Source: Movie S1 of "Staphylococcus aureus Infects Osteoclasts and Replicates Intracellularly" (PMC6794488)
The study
The authors grow osteoclasts (bone-resorbing cells) from mouse bone marrow macrophages with M-CSF and RANKL, expose them to the bacterium Staphylococcus aureus (USA300 strain LAC), and ask what becomes of bacteria taken up by the cells.

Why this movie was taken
Other assays in the study measure whole cultures; this one follows an individual infected osteoclast live. Cells were infected for 30 min with S. aureus expressing GFP (green), treated with gentamicin for 1 h to kill bacteria outside cells, washed, then incubated for 30 min with LysoTracker Red (red, acidic compartments, used as a phagolysosome marker). Time-lapse confocal microscopy, 20x dry objective, 37°C and 5% CO2. Single panel; the grey background looks like transmitted light, though this is not stated. One image every 30 min, with a printed clock from 0 to 810 min; playback 5 frames per second. No scale bar is visible in the frames supplied. White arrows are the authors' annotations.

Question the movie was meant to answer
What happens to the green signal in an infected osteoclast over time, and how is it positioned relative to the red signal?

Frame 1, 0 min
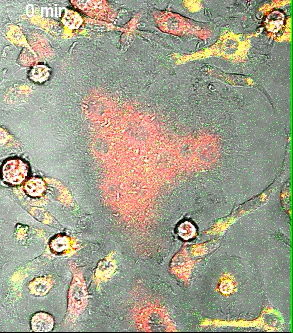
The system is a bone-resorbing osteoclast carrying a recent *S. aureus* infection. Osteoclasts form when M-CSF keeps macrophage precursors alive and RANKL drives them to fuse, giving a giant cell with many nuclei and abundant acidic compartments. On bone, it delivers acid and proteases through a ruffled border to dissolve matrix. Like its macrophage relatives, it can also engulf bacteria, and phagosomes normally mature by fusing with lysosomes, where acid and hydrolases kill the cargo. The movie asks whether GFP bacteria fade or expand inside the cell, and whether they lie within or apart from LysoTracker-labelled compartments.

The central osteoclast is intact and well spread, with at least six nuclei showing as pale ovals that exclude LysoTracker. Its acidic compartments are dispersed through the thick central cytoplasm, too fine to resolve individually, and the signal fades toward what is probably a thin lamella. No distinct GFP cluster stands out within it; the fine GFP speckle also covers cell-free areas, so it is mostly noise, and a few bacteria could be hidden in it. Smaller neighbours, probably unfused macrophages or precursors, show overlapping GFP-channel and LysoTracker signal, which could be bacteria in acidic vesicles or autofluorescence. Several rounded, refractile cells are probably loosely attached or dying.

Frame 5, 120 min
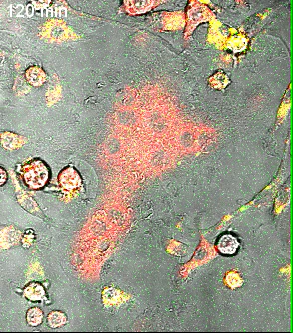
The osteoclast is alive and remodelling its shape, and it may have taken in one small neighbour, with no sign yet of bacterial expansion. At 30 min a thin, weakly LysoTracker-positive patch lies free of one corner; by 60 min that corner reaches out as a tapering process with a nucleus-like oval inside, and by 90 min the process is gone and the corner seems to hold an extra nucleus. This sequence fits fusion with a flattened precursor, which mouse marrow osteoclasts do in culture (PMC3349023), but protrusion alone is possible because the moment of contact was not captured.

The opposite end lengthens into a lobe joined to the main body by a narrower bridge. It now holds about four nuclei, and LysoTracker fills ground that was only faint at the start, so acidic organelles and nuclei have moved into a probable thin lamella. Actin-driven protrusion with microtubule-based transport is the likely mechanism. The cell now shows about ten or eleven nuclei; besides any fusion, some were probably hidden earlier.

LysoTracker stays broadly distributed, so these compartments remain acidic. A few small GFP-positive specks along the main body's margin could be bacteria, but they are too few and faint to call growth. The mobile smaller neighbours keep their overlapping signals, which still cannot separate bacteria from autofluorescence.

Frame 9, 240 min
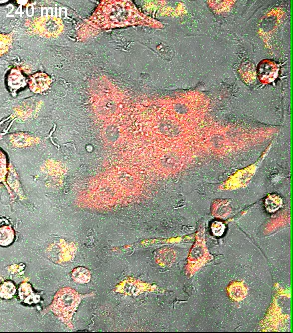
The osteoclast is still vigorous and motile, redistributing cytoplasm and nuclei with no visible bacterial expansion. The nuclei-rich lobe empties back toward the main body: at 150 min only a thin, bulb-tipped tail marks its former reach, and by 240 min the lobe is short and broad. This looks like rear retraction, probably actomyosin contraction with adhesion release.

On the opposite side, a nucleus-bearing arm appears by 180 min, touches small neighbours, then shortens by 240 min as its nucleus moves into the body. A rounded mononuclear cell stood near that site at 150 min, so fusion of a precursor is possible. However, a similar round cell lies nearby at 180 min, and 30 min sampling cannot separate fusion from an ordinary protrusion. A second, tapering process now reaches a spindle-shaped neighbour.

LysoTracker fills the thick cytoplasm throughout, so acidic compartments persist. The marginal GFP specks have not grown into a cluster, which weakens the case that they were replicating bacteria.

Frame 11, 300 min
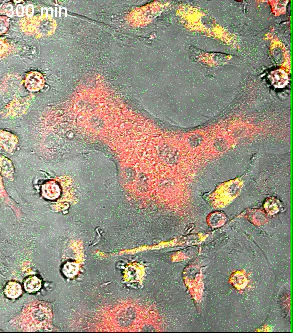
The osteoclast is pulling itself into a three-armed shape while still showing no bacterial expansion. The former nuclei-rich lobe draws in by 270 min, and its nuclei probably make up the group now lying close together in the lower arm. By 300 min, smooth concave margins span the gaps between arms. Such arcs typically form where actomyosin tension pulls a free edge inward between adhesive anchor points, so the cell is probably contracting between its arms while the tips stay attached.

Protrusion continues too: a thin, weakly LysoTracker-positive lobe spreads from the opposite end, with a round, nucleus-like outline inside. It may be a lamella filling with organelles, though an overlapping or fused mononuclear cell cannot be excluded. The process that reached the spindle-shaped neighbour has lost that contact, so it did not lead to fusion.

LysoTracker still fills the thick cytoplasm, so acidification persists. A few GFP-positive specks remain near the margin, without a growing cluster.

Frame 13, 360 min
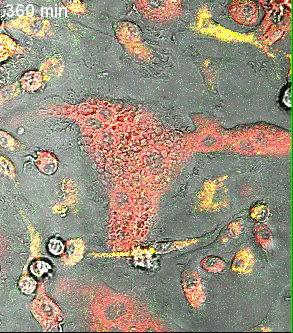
The osteoclast's cytoplasm is turning coarsely granular, the first marked internal change in this cell. The texture starts in the upper arm by 330 min, where the tip looks bubbly, and by 360 min fills the body and the lower arm. The nucleus-bearing side arm stays comparatively smooth, so a simple focus shift is unlikely, although thickening of the contracting body could exaggerate the contrast.

Many rounded, refractile profiles lie among or are rimmed by LysoTracker signal, which fits swollen endolysosomes or other vacuoles. Infection stress or a bacterial toxin could cause this, but so could ordinary vacuolation. No matching GFP increase appears, so the granules cannot be called bacteria. Retained LysoTracker means acidification, and the proton pumping behind it, continues.

Meanwhile the cell retracts its upper arm to a tapered tail, withdrawing the thin lobe seen at 300 min, and extends its lower arm until it meets or overlaps an elongated neighbour and a rounded, refractile cell. No fusion is visible.

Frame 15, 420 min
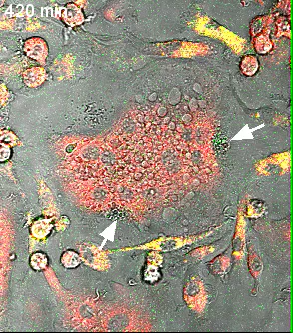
The osteoclast now carries the first convincing bacterial cluster and a second, granular candidate, both outside its main acidic territory. By 420 min two dark, granular clusters (arrows) lie at its margin; the one on the side of the retracted arm has clear GFP, while the other has none above background. The first is LysoTracker-poor. At the second site, granules at 390 min carry about as much LysoTracker as the cytoplasm around them, and at 420 min less than half, so they may have emerged from, or simply lain over, acidic cytoplasm. The first cluster fits *S. aureus* multiplying in a non-acidified vacuole or the cytosol, but extracellular growth against the cell cannot be excluded. Even at broth doubling times near half an hour (PMC12478902), it could not have grown from one bacterium since 390 min; a small refractile body without GFP at its site then may be a precursor, dim or out of focus.

A separate, dark-edged body with GFP in one part also lies within LysoTracker-rich cytoplasm at the far corner at 420 min. It could be bacteria in a phagosome, or a particle on the cell, and one frame cannot decide. A similar granular patch without GFP lies on ground the upper arm covered at 360 min, so dark granules alone do not identify bacteria.

The osteoclast also retracts its side and lower arms by 390 min, gathering nuclei into a compact body. Its vacuoles then enlarge, the biggest with pale, LysoTracker-poor interiors at the edges, which weakens the idea that all are swollen acidic endolysosomes. Persistent LysoTracker elsewhere argues against wholesale loss of acidification.

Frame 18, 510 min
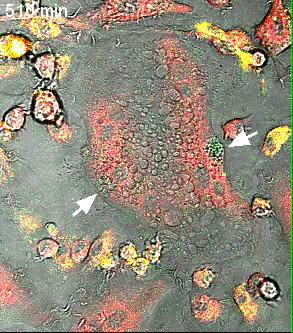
The osteoclast is spreading again, and its acidic compartments are separating from a growing field of non-acidic vacuoles. Until 450 min LysoTracker covers most of the vacuolated body. As a nucleus-bearing arm lengthens through 480 and 510 min, the signal retreats into flanking, nuclei-rich bands and leaves the middle packed with pale vacuoles. The bands and neighbours stay labelled, so general dye loss is unlikely. Probably vacuoles displace acidic organelles as the centre flattens, though local loss of acidification is possible.

The GFP-positive body seen in the far corner at 420 min is not found at 450 min; loss of GFP, departure or a focus change could each explain that. The strongly GFP-positive cluster persists beside, not within, the LysoTracker-rich cytoplasm. By 480–510 min the cell's smooth outer edge appears to pass around it, which favours an intracellular site over growth outside, without saying whether that is cytosol or a non-acidified vacuole. Its granular outline hardly enlarges, but the GFP-positive area inside it grows by roughly 1.6 to 1.9 times between 420 and 510 min, from growth, stronger expression or more of the cluster entering the focal plane. The second cluster travels with the shifting margin, suggesting it is attached or internal, but its granules loosen and lose contrast by 510 min, and its GFP has not risen reliably above background; it remains only a candidate for bacteria.

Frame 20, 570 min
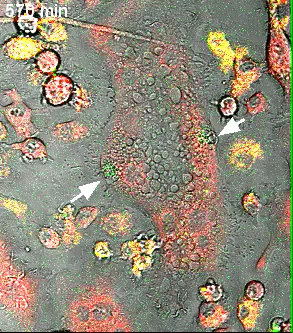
The osteoclast now holds two clearly GFP-positive bacterial clusters while it stretches into a longer, thinner, more vacuolated cell. The second cluster lies as a faint strip along the margin at 540 min, then is compact and clearly GFP-positive at 570 min, the first time its GFP stands well above background. This makes its earlier granules likely to have been bacteria that were outside the confocal plane, few, or weakly expressing GFP; growth could contribute, and killing or dispersal becomes a poor explanation for their fading at 510 min. The first cluster stays bright at 540 min, then shows GFP mainly on its inner side by 570 min, within a smooth marginal bulge. That outline again favours an intracellular site. Its dimming could be bacteria lost or simply tilted out of the focal plane, so neither cluster's brightness can be read as bacterial number. Both remain largely LysoTracker-poor, although acidic cytoplasm abuts them.

Meanwhile the lower arm lengthens, carrying several nuclei, and pale vacuoles, some larger than before, spread through the upper body. LysoTracker fades there between 540 and 570 min but persists in one flank and the lower arm, so thinning or local loss of acidic organelles is likelier than general failure of acidification.

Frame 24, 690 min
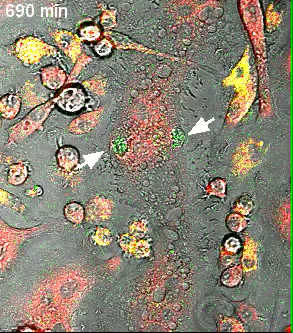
The osteoclast retains two GFP-bearing bacterial clusters as it stretches into a long, narrow strap. Its lower, nuclei-bearing end moves steadily away from the body, probably by protrusion there while the middle narrows, and LysoTracker-labelled, vacuolated cytoplasm also extends past the opposite edge of view. The cell is thus drawing out into separate thick territories joined by thin cytoplasm. By 690 min, LysoTracker is concentrated around the nuclear region between the clusters and in the distant lower arm, with a pale, vacuole-packed stretch between. Organelles have probably redistributed, and persistent labelling shows that acidification has not collapsed.

The first cluster regains GFP across most of its area by 600–630 min, so its partial dimming at 570 min was probably a focus or tilt effect. By 690 min both clusters are compact, rounded and strongly GFP-positive, still largely LysoTracker-poor despite adjoining acidic cytoplasm. They travel with the narrowing cell, favouring internal or firmly attached bacteria. The second cluster's GFP-positive area grows about 1.5 to 1.8 times between 570 and 690 min, with a dip at 660 min. Growth, brighter expression or better focus could all produce this. It does not rule out replication: in macrophages USA300 rises only about five- to six-fold between 1.5 and 12 h of infection (PMC6050959), far slower than in broth. GFP persistence alone does not prove viability.

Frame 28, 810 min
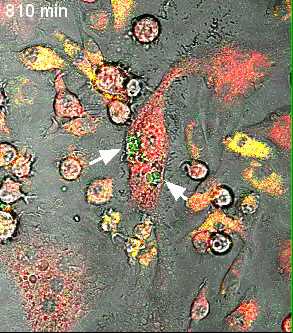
The osteoclast ends the movie alive and dividing its cytoplasm into separate compartments, with both bacterial clusters kept in the central one. The strap below thins through 720 min; by 750 min the LysoTracker-positive lower compartment has a tail tapering up toward the body, and by 780–810 min it has moved down out of view, leaving at most a faint strand. The lower part therefore moved away and was not drawn into the central body. This resembles osteoclast fission, in which multinucleate compartments move apart until a thin connection breaks (PMC3349023), although the break itself is not resolved. On the other side, a LysoTracker-rich mass with at least three nuclei stands by 720 min where the cell's own upper end lay at 690 min, so it is probably that end. A bridge joins it to the central body from 780 min and is distinct at 810 min; a persisting thin link, reconnection or fusion with a neighbour could explain it.

The central body narrows to a spindle, its pale vacuoles recede, and LysoTracker within it intensifies, probably because acidic organelles are packed into thicker cytoplasm. The clusters draw closer and swap order along the cell's axis, and by 810 min one sits just inside the margin. Being carried this way strengthens the intracellular reading. Both remain GFP-positive and LysoTracker-poor amid acidic cytoplasm, consistent with residence outside mature phagolysosomes, and neither shows net growth after 720 min. A neighbouring osteoclast also turns granular without a visible cluster, so vacuolation is not specific to visible bacterial clusters.

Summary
An osteoclast is a multinucleate, macrophage-derived cell rich in acidic compartments, where engulfed bacteria are normally killed as phagosomes fuse with lysosomes. From 0 to 300 min this one protruded and retracted arms, moved its nuclei and possibly fused with a small neighbour (30–90 min), with LysoTracker throughout its thick cytoplasm and no convincing bacterial cluster. Its cytoplasm turned granular at 330–360 min. By 420 min it was full of vacuoles, many pale and LysoTracker-poor, and two granular clusters lay at its margin, one GFP-positive and the other without GFP above background until 540–570 min. From 450 to 690 min the cell stretched into a strap, and acidic organelles withdrew into flanks and nuclear regions, probably displaced by vacuoles. By 690 min both clusters were compact and strongly GFP-positive. From 720 to 810 min the lower, nuclei-bearing compartment moved away, probably by osteoclast fission, while a bridge joined the central body to a multinucleate mass, probably its own upper end. The central spindle kept both clusters, its vacuoles receded and its LysoTracker intensified. The cell still moved and kept acidic compartments, so it apparently survived throughout.

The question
Partly answered. GFP was not visibly clustered at first, appeared in one marginal cluster by 420 min and in a second by 570 min, and persisted to 810 min. Both stayed largely LysoTracker-poor beside acidic cytoplasm (570 and 810 min), consistent with bacteria outside mature phagolysosomes. This contrasts with macrophages, where replicating USA300 lie in LysoTracker-positive phagolysosomes (PMC6050959). A GFP-positive body within acidic cytoplasm at 420 min, not found at 450 min, may be an exception. Being carried with the contracting cell favours an intracellular site, but the early marginal position leaves external attachment possible. The GFP-positive area of each cluster rose, then stopped gaining after about 720 min. This suggests multiplication, but focus or expression could also raise it, and cluster formation was not captured. Noise, 30 min sampling and one optical plane prevent counting. One cell, without a membrane marker, cannot separate cytosol from a non-acidified vacuole or prove viability.

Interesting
1. Vacuolation preceded the visible clusters, then largely receded in the central body by 810 min; a neighbouring osteoclast became granular without a visible cluster. This could be a toxin effect, macropinocytosis or culture stress. The change is clear, its cause uncertain. Test uninfected imaged controls, toxin mutants, and dextran uptake with LAMP1 or Rab markers.

2. The second cluster was granular in transmitted light at 420 min but lacked clear GFP until 540–570 min. Bacteria outside the confocal plane, delayed reporter expression or growth could explain it; I have low confidence in any one. A similar GFP-free patch lay on ground the upper arm had just left, so granules alone can mislead. Test with z-stacks, a constitutive second fluorophore and a viability reporter.

3. The infected cell apparently split, and both clusters stayed with the central compartment while changing order along its axis. Fission is known in uninfected osteoclasts (PMC3349023), so infection need not cause it, but it could leave some daughter compartments without visible bacteria and concentrate the bacteria in others. The separation is fairly certain, the inheritance pattern rests on one cell, and the parts that left view were not followed. Test with membrane and actin markers, wider fields, and counts of bacteria per daughter in infected and uninfected cultures.

